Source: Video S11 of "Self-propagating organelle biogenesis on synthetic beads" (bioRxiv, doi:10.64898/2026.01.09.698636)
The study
The authors inject 1 µm synthetic beads, coated with a nanobody that captures a tagged protein, into living early Drosophila embryos. They test what beads loaded with individual centrosome assembly proteins do in the shared cytoplasm, where nuclei and centrosomes go through rapid, near-synchronous cycles.

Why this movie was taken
It is one of a set testing single centriole assembly proteins, each on its own. Anti-GFP-nanobody beads were injected into an embryo expressing Sas-4-GFP from the ubiquitin promoter (green; it binds the beads, and Sas-4 is also a normal centriole protein) and Jupiter-mCherry (magenta; microtubules, labelled MTs). A magnet drew the beads to the embryo cortex. Single panel; the black asterisk marks one bead. Spinning-disk confocal; the general methods describe maximum projections of 41 sections 0.5 µm apart. The printed clock is mins:secs from the first image, taken about 15-30 min after injection, and runs from 00:00 to 20:00 in 41 frames (about 30 s apart, inferred). Scale bar 5 µm.

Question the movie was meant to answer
How do beads carrying Sas-4, and the microtubules and Sas-4 signal around them, behave over time in the cycling embryo?

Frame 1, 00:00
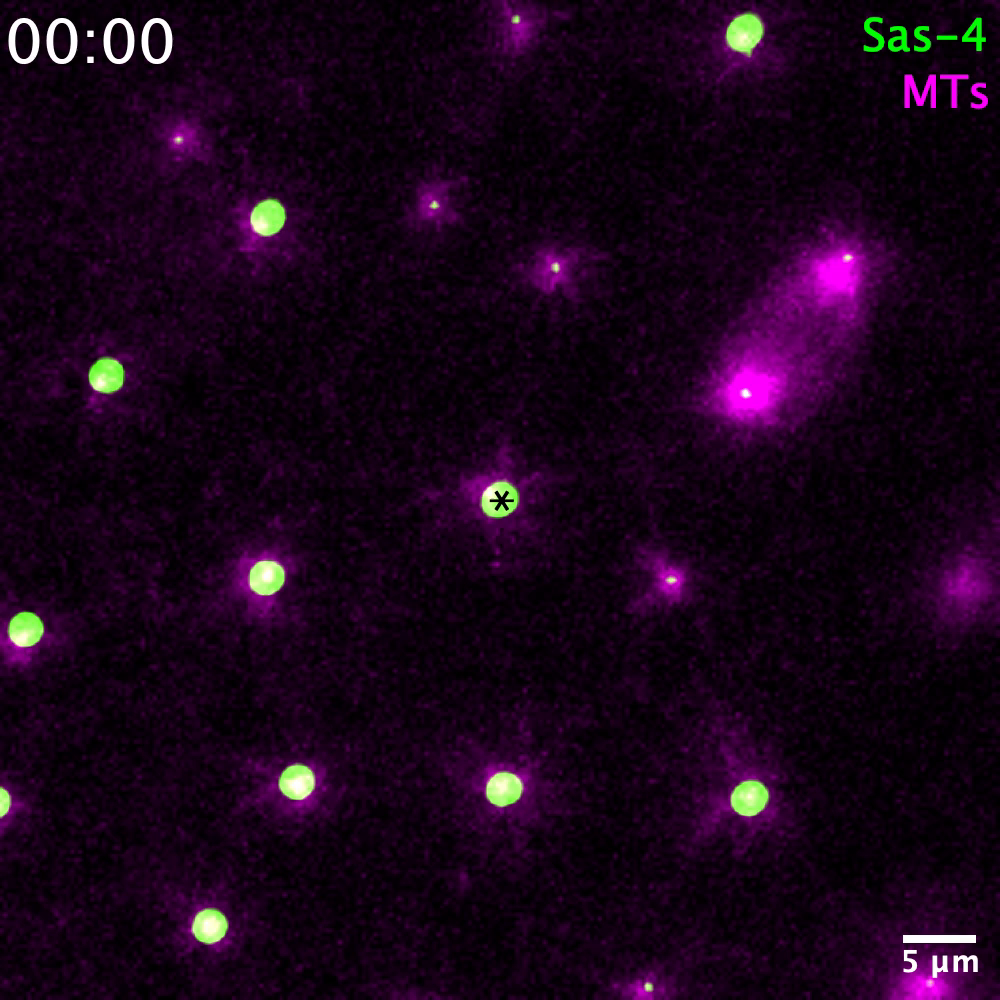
The early Drosophila embryo is a syncytium: nuclei share one cytoplasm and divide rapidly in near synchrony, driven by Cdk/cyclin oscillations. Each centrosome has centrioles at its core, and Sas-4 normally helps build them and link them to the pericentriolar material that nucleates microtubules. Here, nanobody-coated beads capture Sas-4-GFP, testing whether concentrating this one protein on an artificial surface is enough to recruit microtubule-organising machinery and tie it to the cell cycle.

At the start, the beads are already heavily loaded with Sas-4, and many, including the asterisked one, carry weak, uneven microtubule halos with a few radiating fibres. They therefore seem to organise or capture some microtubules, though this frame cannot separate the two. The embryo's own centrosomes are far stronger: one pair, about 12 µm apart, has a Sas-4 dot in each intense aster and a fainter microtubule haze between them. This is probably a nucleus entering mitosis or an early spindle, but its stage needs later frames.

Several other small Sas-4 dots have modest asters and no evident nucleus or spindle. They could be free centrosomes, newly formed centrioles or Sas-4 assemblies shed from beads; whether they duplicate should help distinguish these.

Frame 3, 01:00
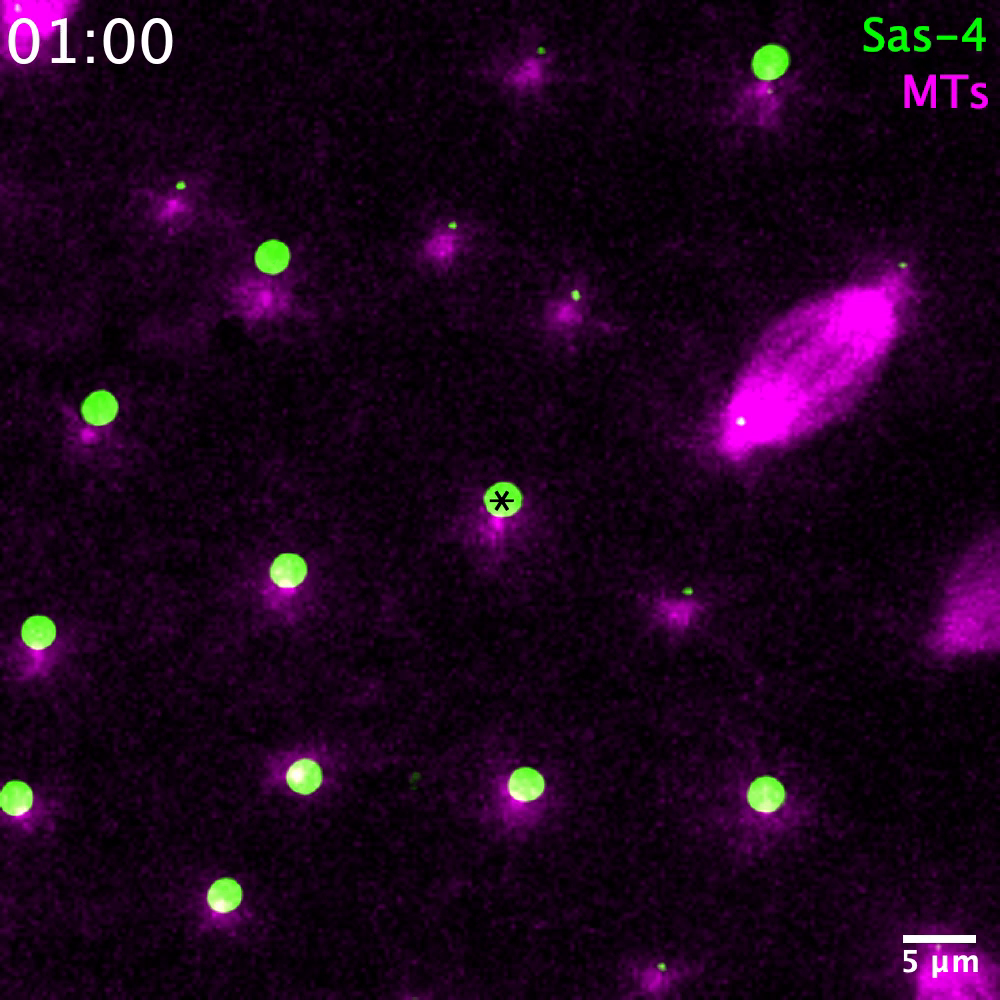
The nucleus between the two strong asters has entered mitosis. Within 30 s, bundled microtubules replaced the haze between its centrosomes, and by 01:00 they form a dense, pointed spindle. The first frame therefore probably caught late prophase, just before nuclear envelope breakdown. A neighbour at the field edge also assembles a spindle, as expected from shared Cdk1 activation.

The Sas-4 beads share this cytoplasm but build nothing comparable. Their microtubule patches stay weak and perhaps become more compact. Without nearby chromosomes, the free Sas-4 dots also keep modest asters and do not visibly duplicate, leaving their identity open.

Sas-4 now sits to one side of its microtubules at most beads, free dots and even one spindle pole. The shared direction, while structures shift relative to one another, suggests cytoplasmic movement between sequential channel exposures rather than asters detaching, so microtubule attachment cannot be judged from this offset.

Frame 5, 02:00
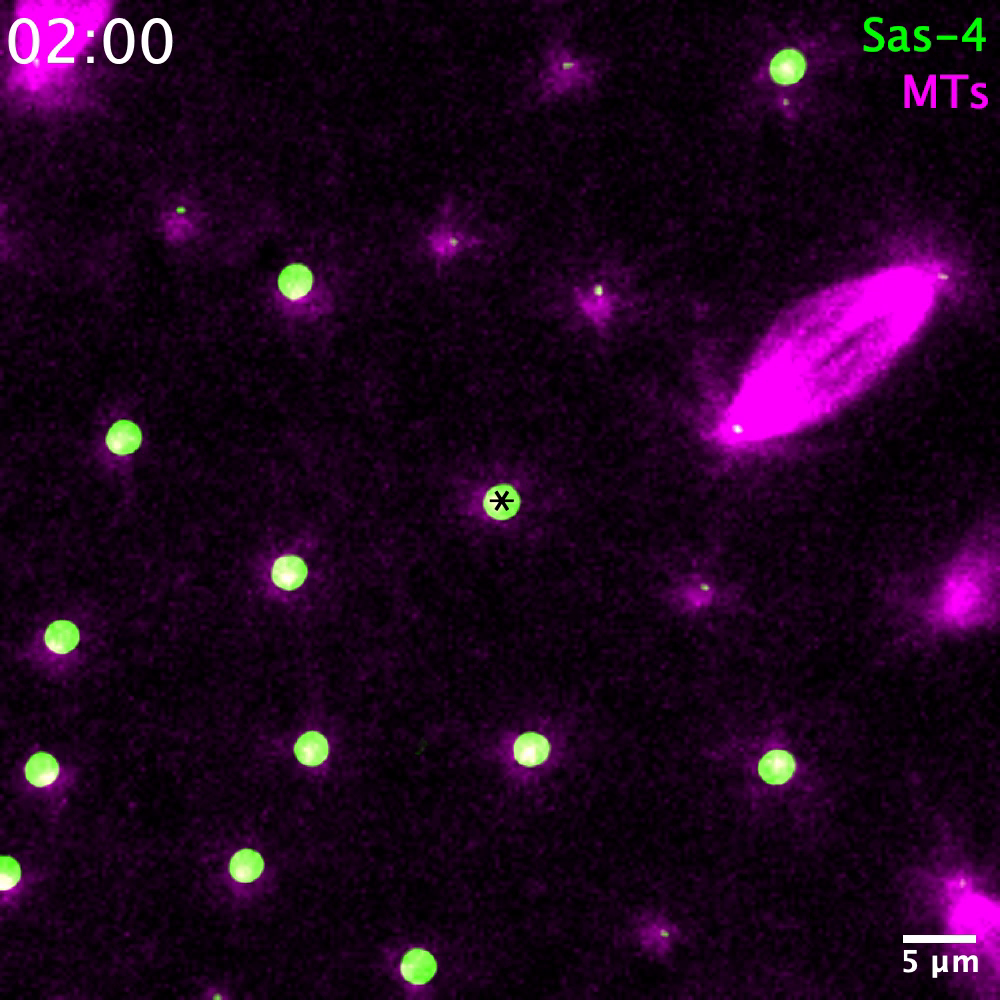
The spindle lengthens and its fibres sharpen, consistent with reaching metaphase: its Sas-4-marked poles move from about 15 to 17.5 µm apart, and dark slits open between bundles at mid-spindle. Those slits may be space occupied by unlabelled chromosomes, but without a DNA marker early anaphase cannot be excluded; no midzone or telophase form is visible.

The beads do not follow this build-up. Their halos remain weak and most look fainter, including the asterisked one. Mitotic Cdk1 activity, which in other systems makes microtubules shorter and more dynamic, could explain this, though more of the signal now lies over the bead, where it is harder to judge. That re-centring, shared by most free dots, supports the earlier reading that the offset came from movement.

The free dots still keep small asters and do not visibly split. One small Sas-4 dot stays about 2 µm from a bead with faint microtubules of its own, so that bead's halo may partly belong to the dot.

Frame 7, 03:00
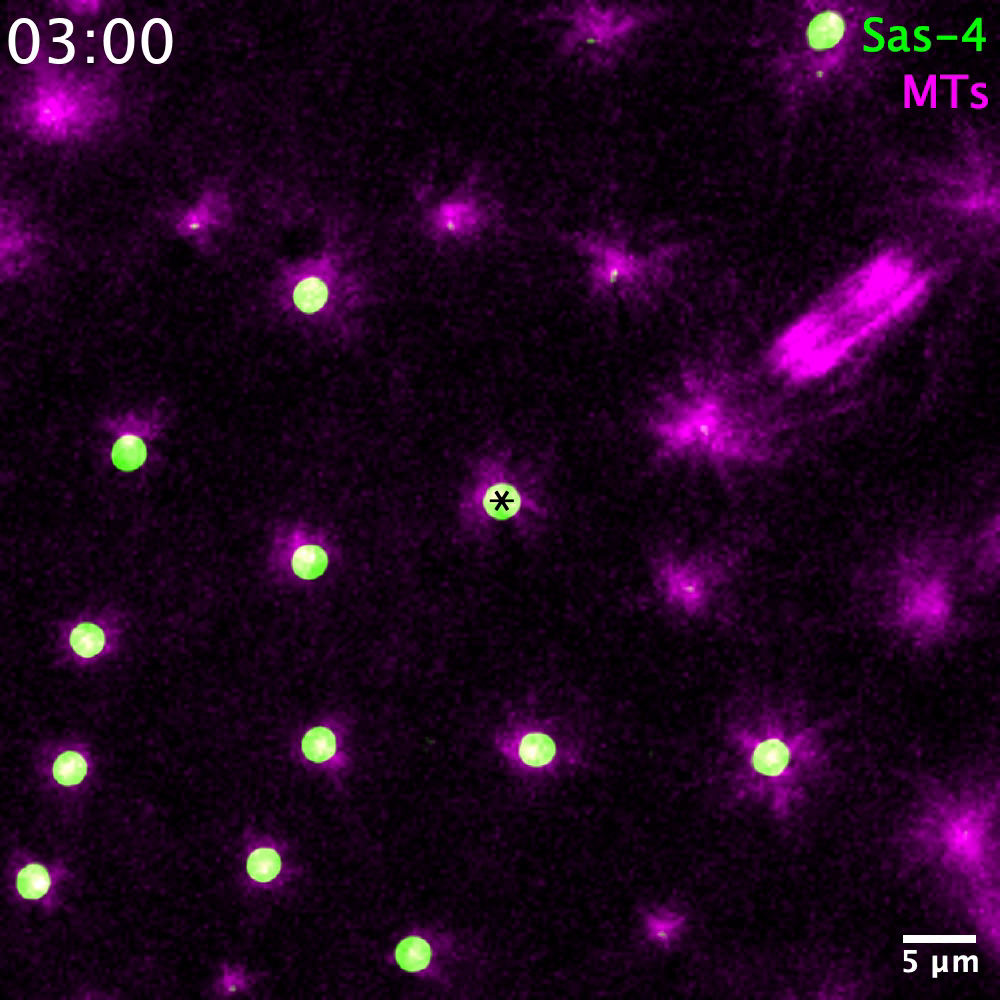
The embryo has passed through anaphase into late anaphase or telophase. The spindle first narrows and stretches, its poles reaching about 19.5 µm apart by 02:30. By 03:00 its bundled central microtubules, about 12 µm long, have separated from the polar asters, now at least 25 µm apart. The dark gaps between them probably hold the segregated, unlabelled chromosomes. Neighbouring spindles at the field edge also give way to broad asters, so mitotic exit is shared.

The Sas-4 beads now respond too: many halos strengthen, with short fibres around the asterisked bead and a distinct star-shaped aster on another near the field-edge asters. The free dots also extend longer fibres. Falling Cdk1 activity, which elsewhere permits longer, more stable microtubules, would explain this and supports the earlier account of mitotic dimming. Bead responses remain uneven, and nucleation is still not separable from capture.

At several beads the microtubule offset has reversed sides as structures drift, strengthening the movement explanation. One free dot looks elongated, but movement could cause this, so duplication is unproven.

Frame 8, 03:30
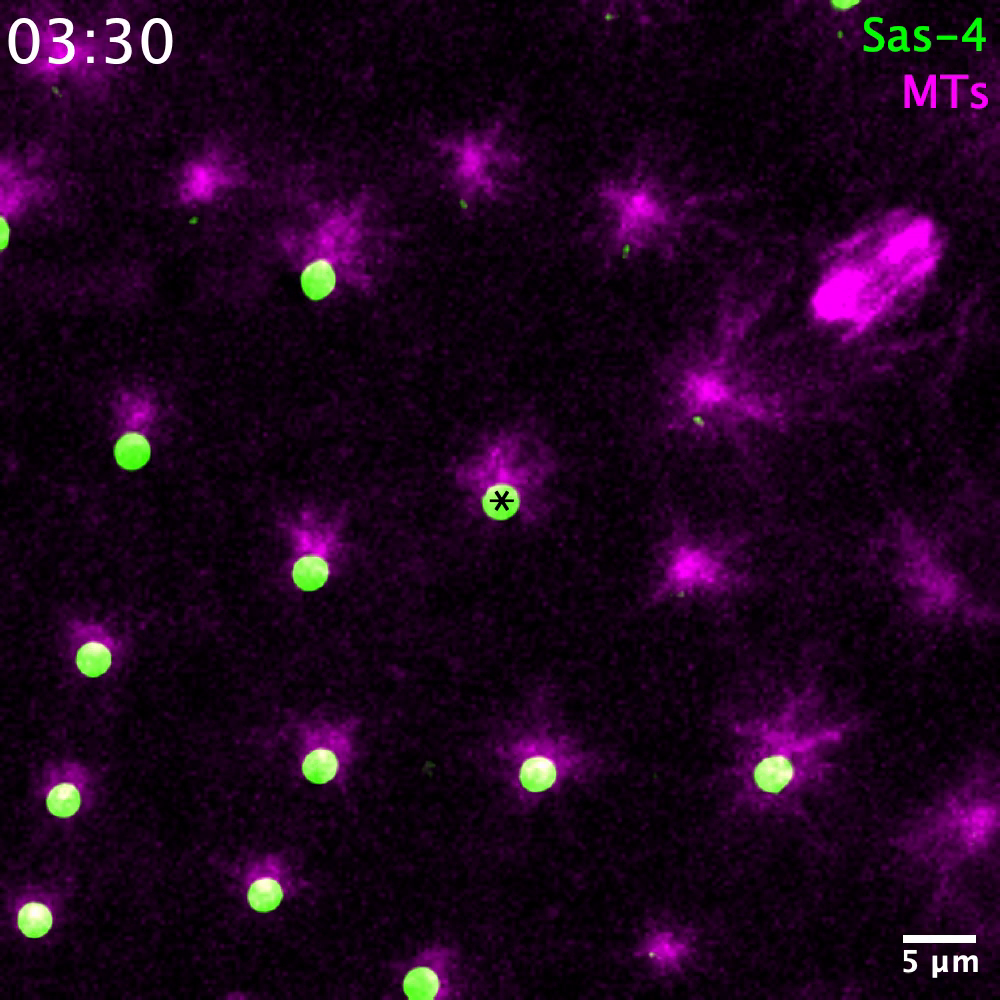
The embryo continues through telophase. The dividing nucleus's central microtubules shorten by roughly a fifth and condense into two dense halves with a dimmer middle, probably the antiparallel overlap zone, where markers of this kind can be weak or excluded. The visible polar aster tightens and sends two arms back toward the midzone. They flank a dark area where a daughter nucleus is probably reforming.

Most Sas-4 beads gain microtubules together, including the asterisked one, and the bead near the field-edge asters grows longer, branching fibres. Free-dot asters also brighten and become more focused. This supports a shared, cell-cycle-linked release from mitotic suppression, though bead responses stay uneven.

Beads and dots spread apart along one axis, as if the cortex is stretching or flowing. Microtubules now lie to the same side of nearly every bead, free dot and the polar centriole, again implicating movement between exposures, not aster detachment. Some dots look elongated, possibly separating centrioles, but blur from movement remains possible.

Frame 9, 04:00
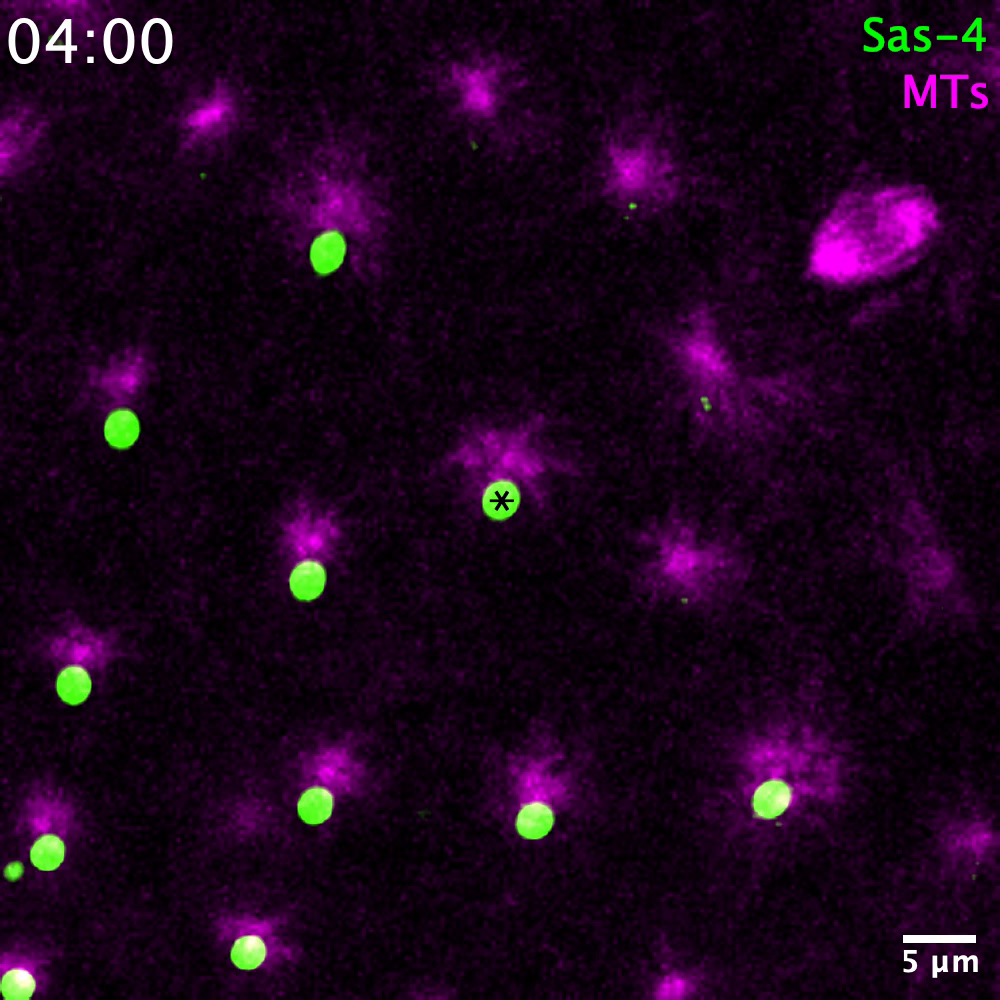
The embryo moves further through telophase, and its centrioles now seem to be separating. The polar centriole's Sas-4 signal, a short bar at 03:30, resolves into two dots about 0.5 µm apart, and a free aster's dot becomes an unequal pair nearly 1 µm apart. Fly embryo centrioles normally disengage around mitotic exit, so this favours at least that free dot being a centrosome rather than a Sas-4 clump. Movement during image collection could still duplicate a dot; lasting, widening pairs would settle it.

The central spindle shortens a little further, from about 10.5 to just under 10 µm, and bows into a hollow lens with dense ends, probably as reforming nuclei or the cytoplasm between them push its outer bundles apart. The polar and several free asters become dimmer and more diffuse.

The Sas-4 beads keep their microtubules: the asterisked halo broadens, while the bead near the field-edge asters loses distinct long fibres. No bead shows clear Sas-4 splitting. Continued spreading and larger shared offsets still point to cytoplasmic movement.

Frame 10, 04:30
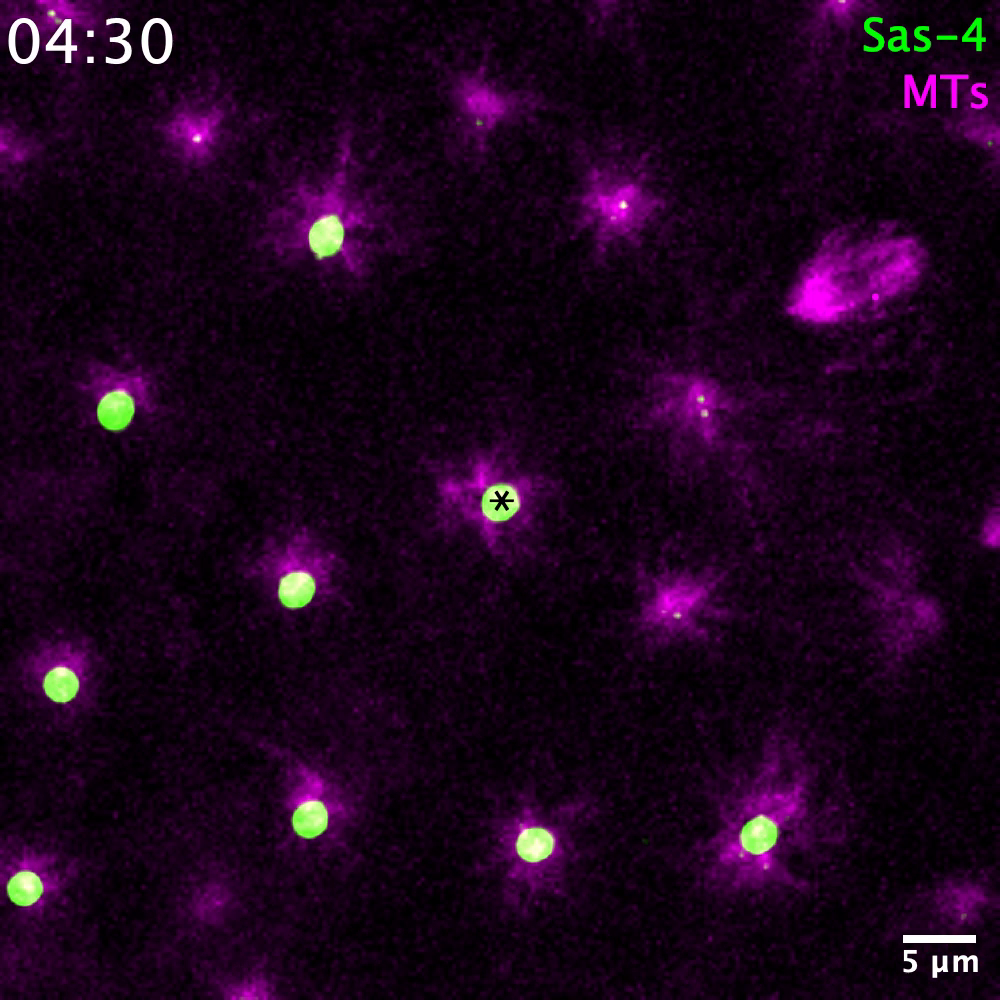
The embryo's centrioles continue to separate as it finishes mitosis. The polar pair widens from about 0.5 to 1 µm apart, the free-aster pair seen at 04:00 persists at roughly 1 µm, and a second free aster now shows two unequal dots. Because Sas-4 again sits within or close to these asters, the earlier offset was probably movement, and blur alone is now a weaker explanation for the pairs. These free dots are more likely centrosomes with disengaging centrioles than shed Sas-4 clumps.

The central spindle stays about 10 µm long but dims, mostly along its flanks and at one end, consistent with midzone disassembly.

The Sas-4 beads keep their microtubules, which re-centre around several of them. Short fibres flank the asterisked bead, and other beads have longer ones, one reaching roughly 7 µm, fitting a low-Cdk1 state. The largest bead array has two faint Sas-4 dots beside it, so nearby centrioles may contribute to it. No bead's Sas-4 visibly splits.

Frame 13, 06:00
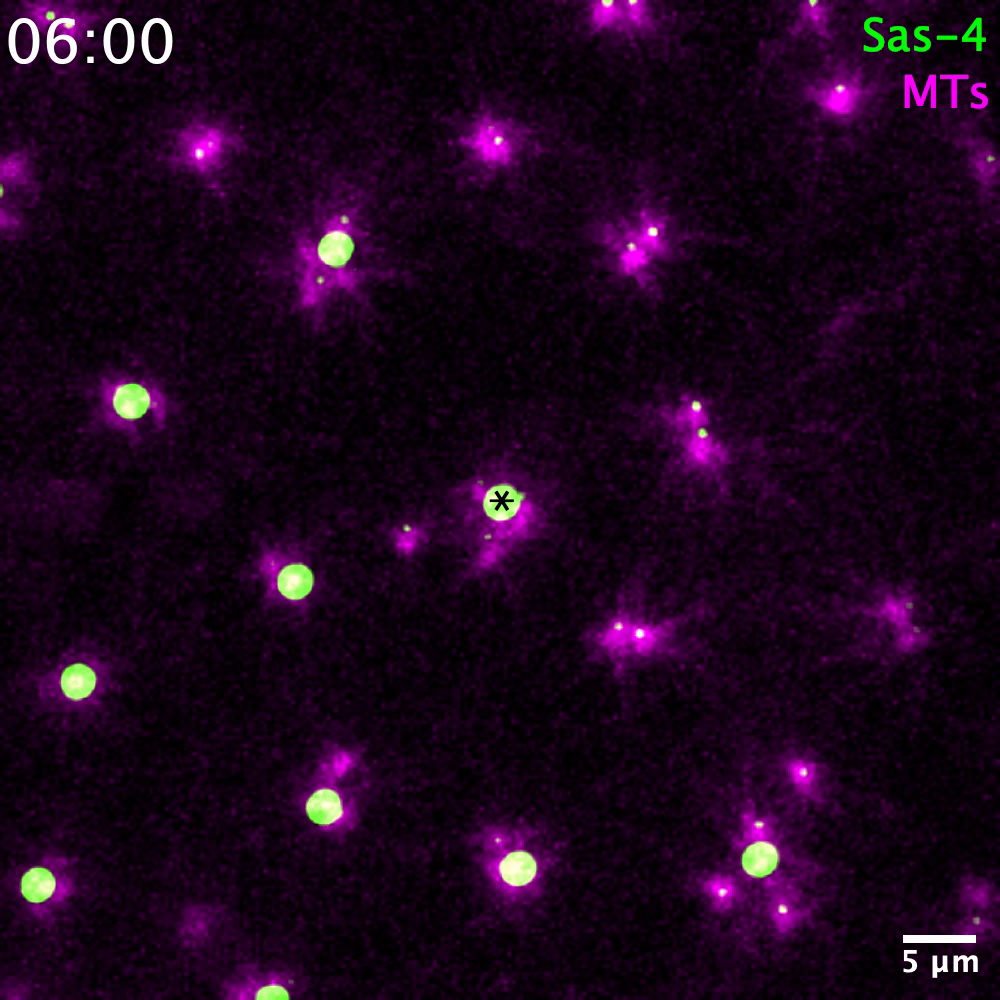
The embryo completes telophase and enters the next interphase. Its central spindle fades almost completely by 06:00 as midzone microtubules disassemble. Three centriole pairs move from roughly 1 µm apart or less to about 1.6-2 µm, and their shared asters divide into separate foci. This strongly supports disengagement into two centrosomes and argues against movement blur.

Small Sas-4 dots now emerge around several Sas-4 beads, many with their own microtubule foci. Around the bead with the largest array, four dots brighten and spread. A patch from the asterisked bead's halo moves outward to about 6.5 µm away and resolves into a small aster with a Sas-4 dot, while other dots remain closer. Sas-4 beads probably seed centriole-like structures that are released after mitosis, though captured embryo centrioles could look the same.

The earlier halo growth should therefore not be credited to the bead surface alone. Beads without clear satellites keep only compact, weak halos.

